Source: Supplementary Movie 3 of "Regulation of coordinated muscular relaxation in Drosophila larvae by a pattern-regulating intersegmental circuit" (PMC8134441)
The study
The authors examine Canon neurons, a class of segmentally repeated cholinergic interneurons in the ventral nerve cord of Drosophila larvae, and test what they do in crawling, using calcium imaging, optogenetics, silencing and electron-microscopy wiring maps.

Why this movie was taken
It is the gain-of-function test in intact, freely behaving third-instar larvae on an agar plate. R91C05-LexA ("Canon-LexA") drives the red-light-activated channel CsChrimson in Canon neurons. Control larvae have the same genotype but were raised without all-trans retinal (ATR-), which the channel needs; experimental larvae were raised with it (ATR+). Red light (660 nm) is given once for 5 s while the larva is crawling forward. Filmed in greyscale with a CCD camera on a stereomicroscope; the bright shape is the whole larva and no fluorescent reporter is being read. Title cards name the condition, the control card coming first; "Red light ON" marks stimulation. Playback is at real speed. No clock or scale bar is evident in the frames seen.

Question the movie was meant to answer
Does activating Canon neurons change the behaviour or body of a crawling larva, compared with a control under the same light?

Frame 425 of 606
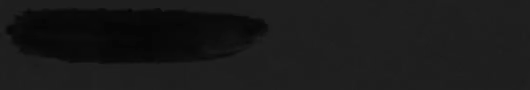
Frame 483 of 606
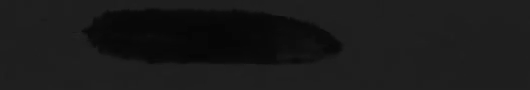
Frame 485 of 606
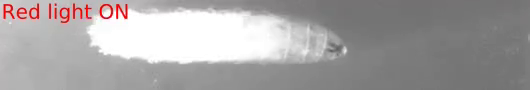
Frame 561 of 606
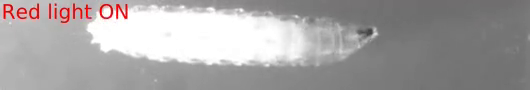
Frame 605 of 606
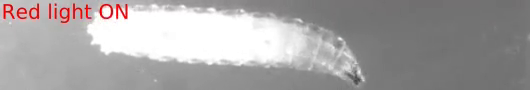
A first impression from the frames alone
With the head withdrawn, the arrested larva is almost exactly as long as at light onset, so 'lasting trunk extension' may be mostly head position. Seen: at frame 484 the head is blunt with mouthparts drawn in. At frame 570 it is blunt again, the tail is at its light-onset position, and by eye on the contact sheet the tail-to-head distance is only about 1-2% greater. The reported 12% gain (frames 553-561) is present when the head is fully reached out and vanishes when it withdraws. This weakens my note 14, which called the trunk lastingly extended. Inference: at light onset the contraction was probably already at the front and the posterior trunk already relaxed, as in any gap between strides. Canon drive might then hold the trunk in its ordinary between-wave state by stopping new waves from establishing, rather than lowering tone below normal. The long body would arise because no segment is contracted while the head reaches out. Alternative: the head is withdrawn further at 570 than at 484, hiding real trunk lengthening.

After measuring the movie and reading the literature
Equal length hides a slightly longer trunk
In the one stopped larva shown, body length with the head pulled in matches that at light onset only because the head is pulled in further, which hides a trunk about 5% longer; most of the extra length at full reach lies in the head and front end.

Two tests this claim needs could not be run. Segment lengths before the light are unreadable, because those frames are silhouettes, and only 1 of the 10 ATR+ larvae is shown. What follows holds for that larva and one head withdrawal.

When Canon neurons are switched on this larva stops, and the question is whether its trunk lengthens or its head only reaches out. The first reader noticed that with the head drawn in at frame 570 the animal is as long as at light onset. That is right: about 260 px in both, tail in the same place. The conclusion drawn from it is only partly right.

I followed landmarks instead of the outline. Tail to a flank bump near x=239 is 148.0 px at onset and 149.5 at frame 571. A transverse fold further forward moves from 308 to 319 within half a second and stays there while the head withdraws. Tail to fold is therefore about 5% longer than at onset. Fold to head tip is about 38 px at onset, 64 with the head out and 25 at frame 571. The equal length is a cancellation: trunk +11 px, head and front about -13. At full reach, about 70% of the gain is ahead of the fold. Against this, the patch tracker slipped during withdrawal and gave a shorter trunk; I rely on intensity profiles there.

The reader's mechanism is plausible but untested. Seen: the front trunk lengthens, while the tail is carried 21 px forward and then slides back to its start. Inferred: one wave finished, the next was cancelled, and no segment stayed contracted. Tail to the x=239 bump shows no overshoot beyond onset length. Three results point the other way: a lower-edge point nearer the tail ended 6 px forward of its onset position, projected area is 5-7% greater at matched length, and faint margins widen, though only at a loose threshold.

The paper scores area inside the outline, pooling head and trunk, but also shows muscle 6 lengthening in dissected larvae, which head reach cannot explain. Its 'before' averages include contractions, and by eye light-phase lengths overlap earlier between-wave values. Whole-body relaxation on arrest is known from motor-neuron silencing, GVLI activation and a model returning to equilibrium length. What is left as new is a head/trunk split in one animal: a caution about a measure, not a phenomenon.

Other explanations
1. Head position alone. Unlikely (about 5-10%): by row profiles tail to fold stays about 11 px longer while the head is withdrawn and the fold line persists through 561-581.
2. Tone below the ordinary between-wave level. For: scalloped margins and greater area at matched length; tail to botB +6 px; Canon reaches many motor neurons through inhibitory partners (Fig. 5e). Against: tail to bump D only +1%; no width gain at half-maximum, so brightness, flattening or roll could produce it. About 25%, not excluded.
3. Fold mis-identified at 565-571. For: the tracker gave a shorter trunk there. Against: row profiles, kymographs and unmoved bumps at 269 and 298. About 10%.
4. Threshold or blooming at light onset. Can account for part of the length and area change at 485; unlikely to move a fold by 11 px. About 5%.

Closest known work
Nearest opened: PMC3247229: halorhodopsin in motor neurons stops crawling, the entire body relaxes, all segments relaxed during light. Same end state; differs in silencing motor neurons directly.
PMC9199175 (opened): a model in which silencing excitation or driving inhibition in one segment arrests the wave and all segments return to equilibrium length. States the proposed explanation; a simulation without Canon neurons.
PMC4559423 (opened): activating GVLI, a Canon target, stops waves and the entire body relaxes; no head/trunk split in the passages read.
PMC8134441 (source, opened): same arrest and relaxed body; area and muscle 6 only.
PMC10409504 (seen in checks, not opened): activity between waves.
Left as new: only the split of one larva's length gain into head and trunk, and the caution it gives for an outline-area measure.

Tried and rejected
First segmentation (brightness >205) lost the transparent head, so its lengths were not used for lit frames. My first fold matching (308 to 341) implied 14% trunk lengthening; frame-by-frame views and tracking showed 308 to 319. Fold patch tracking failed at 563-571 and contradicts the row profiles there. Pre-light folds could not be recovered from the dark frames. Control tracking held for the four hindmost points only; tracks further forward crossed. Control total length under light is unreliable because trails and the frame edge entered the mask, so it was not used. Upper bump A tracked inconsistently (up to 8 px) and was left out.

